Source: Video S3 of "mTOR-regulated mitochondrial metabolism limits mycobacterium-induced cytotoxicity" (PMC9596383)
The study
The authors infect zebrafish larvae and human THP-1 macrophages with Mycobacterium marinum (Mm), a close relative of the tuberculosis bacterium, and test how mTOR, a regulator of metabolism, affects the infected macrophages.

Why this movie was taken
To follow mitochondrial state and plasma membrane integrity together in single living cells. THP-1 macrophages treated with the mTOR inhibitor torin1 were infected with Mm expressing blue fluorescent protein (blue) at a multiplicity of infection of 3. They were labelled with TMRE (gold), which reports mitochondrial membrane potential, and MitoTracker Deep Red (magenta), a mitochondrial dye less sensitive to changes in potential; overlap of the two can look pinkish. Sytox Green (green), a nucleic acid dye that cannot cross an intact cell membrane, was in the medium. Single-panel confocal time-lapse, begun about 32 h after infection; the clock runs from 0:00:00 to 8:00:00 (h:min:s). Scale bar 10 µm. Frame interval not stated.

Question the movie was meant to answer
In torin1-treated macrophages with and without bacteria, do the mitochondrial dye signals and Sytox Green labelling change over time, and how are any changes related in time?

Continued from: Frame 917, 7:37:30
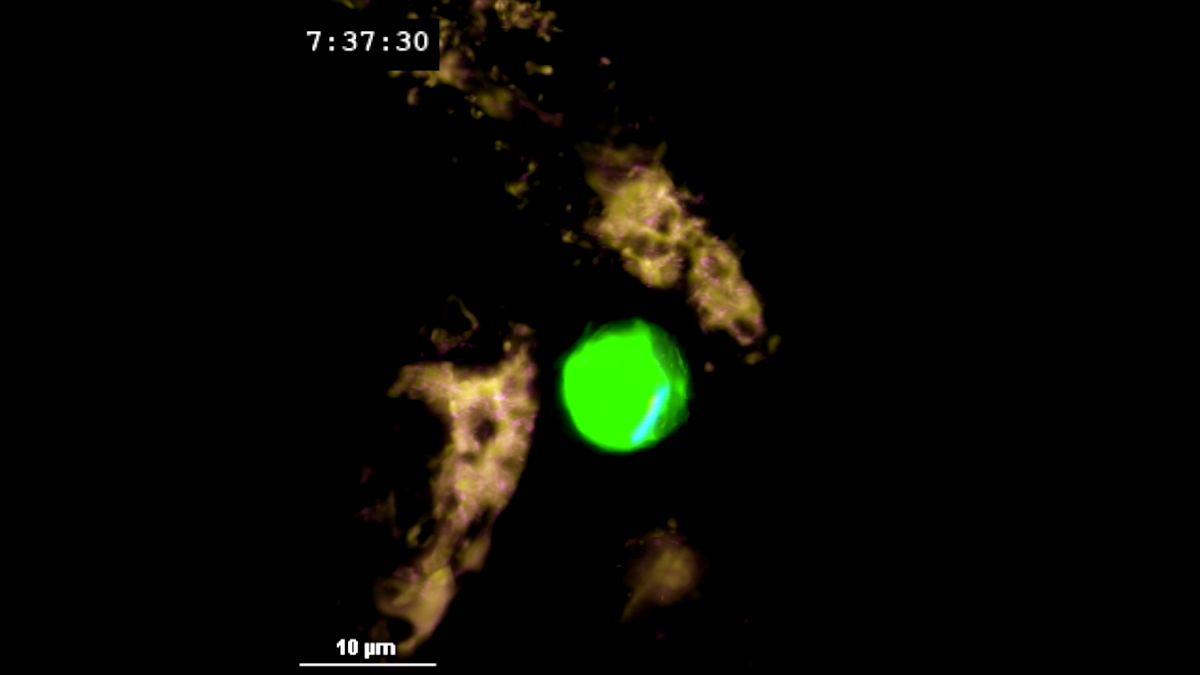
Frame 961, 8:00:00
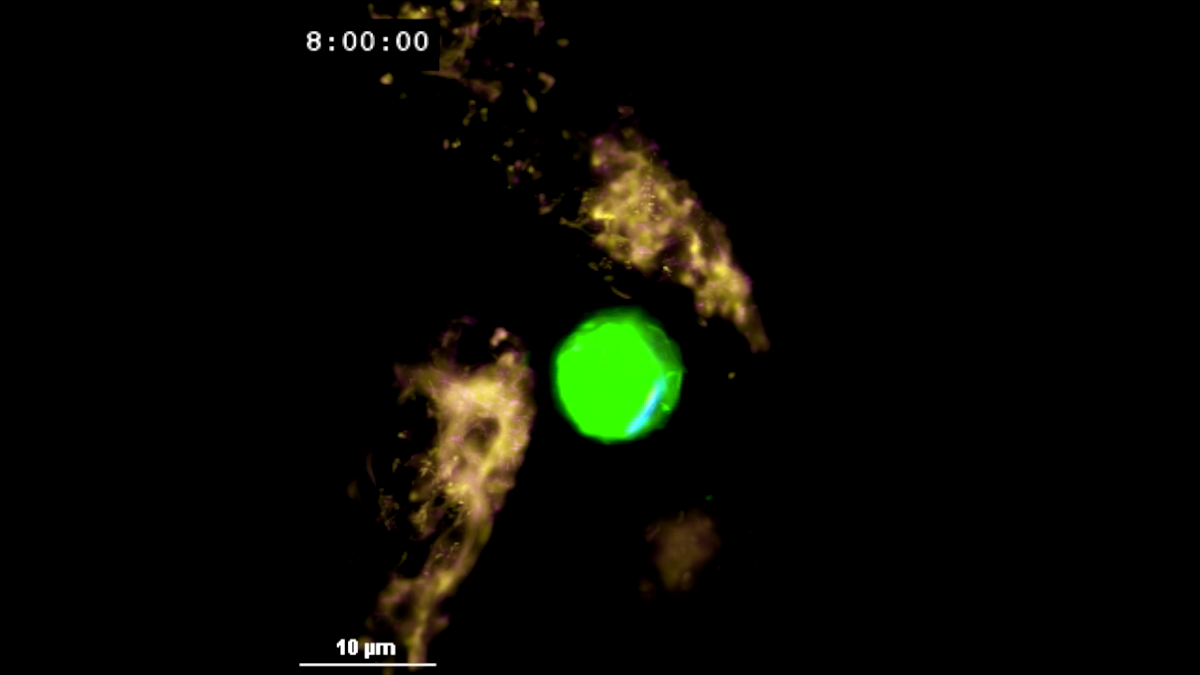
The dead macrophage ends the movie as a cohesive, permeable corpse more than three and a half hours after Sytox first entered, with Mm still held along the same edge of its Sytox-labelled mass. The rod keeps its BFP and shows no clear growth or release, though its viability is unknown.

The living cells still maintain mitochondrial voltage and exclude Sytox. The spread cell's two mitochondrial clusters stay apart until 7:55:30, then join into one tapered mass by 8:00. The elongated cell draws its mitochondria into parallel strands along its narrow end. The small cell's TMRE and MitoTracker dim together to about a third by 7:51 as it blurs and both partly return by 7:54, so it left focus rather than depolarized.

Across eight hours, only the visibly infected cell lost TMRE within minutes, then MitoTracker more slowly, and about two and a half hours after the TMRE collapse its membrane integrity. This order fits mitochondrial failure leading to lytic death, but one cell cannot prove cause, and torin1's contribution needs untreated controls.

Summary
Macrophage mitochondria normally use respiration to maintain a voltage across the inner membrane, which supports ATP production and retains TMRE. ATP in turn powers the ion pumps that protect the cell from osmotic swelling. At 0:00:00 all the torin1-treated macrophages held TMRE and excluded Sytox Green. The rounded cell carried Mm at its rim and was probably infected. Its mitochondria gathered into a cap by 0:52:30 and spread again by 1:42, still charged. From 1:54 its TMRE fell to about half by 2:01:30, a third by 2:06 and under a tenth by 2:36 while MitoTracker still marked the mitochondria, so they depolarized. MitoTracker faded more slowly, by roughly half at 2:36 and to a faint arc by 4:24. At 4:25:30 Sytox first entered the nucleus, showing that the plasma membrane had failed in a lytic death. The corpse stayed cohesive, kept its Mm and gained Sytox signal, most of it within the first hour. Neighbouring cells rearranged their mitochondria but kept TMRE and excluded Sytox, apart from the small cell's dimming, probably through defocus.

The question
The movie answers the question partly. The order of events is clear in one cell: TMRE collapses between 1:54 and about 2:06, MitoTracker fades gradually until 4:24, and Sytox enters at 4:25:30, about two hours and 24 minutes after TMRE had fallen to half. Neighbours without consistently associated bacteria remain charged and Sytox-negative, as 2:36, 5:09 and 8:00 show, which argues against bleaching or phototoxicity as the sole cause. However, one death among a few cells cannot establish that infection or mitochondrial failure caused rupture. Mm's location inside the cell is inferred. The Mm clumps near the neighbours appear for only a frame or a few and probably drift in the medium, but hidden bacteria are not excluded, and torin1's role needs untreated infected and torin1-treated uninfected controls.

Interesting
1. The infected cell excludes Sytox for almost two and a half hours after depolarizing. A falling ATP reserve may set this delay, or a separate lytic pathway may act later. In M. tuberculosis-infected THP-1 cells without torin1, TMRE drops only after the inflammasome assembles and its early drop requires gasdermin D (PMC7210277), so the order here points away from a simple pyroptosis. The delay is clear; the mechanism is a guess. An ATP sensor, glycolytic substrates and inhibitors of pore-forming death proteins could separate these possibilities.

2. The corpse's separate Sytox-labelled nuclear lobes (5:09) give way to one broad mass (6:33, 8:00). The brightest area hardly changes from 5:27 to 6:30, then steps up as the corpse turns, so tilting and saturation explain this better than chromatin swelling, which I hold with low confidence. Z-stacks with labelled histone and nuclear lamina, at unsaturated exposure, would test this.

3. Living macrophages touch the corpse without visible engulfment: the spread cell from 4:48 to about 5:20 and by a brief thread at 7:13:30, the elongated cell around 6:37. Mm stays with the corpse through 8:00. In M. tuberculosis infection most bacilli also stay trapped in the dead cell, but neighbours then engulf them (PMC7210277). Residual membrane or cytoskeleton may trap the bacterium, and torin1 might limit clearance. Retention is well supported; the reasons are uncertain. Membrane-labelled cells, followed longer with and without torin1, would reveal uptake, while a bacterial viability reporter would show whether Mm survives.

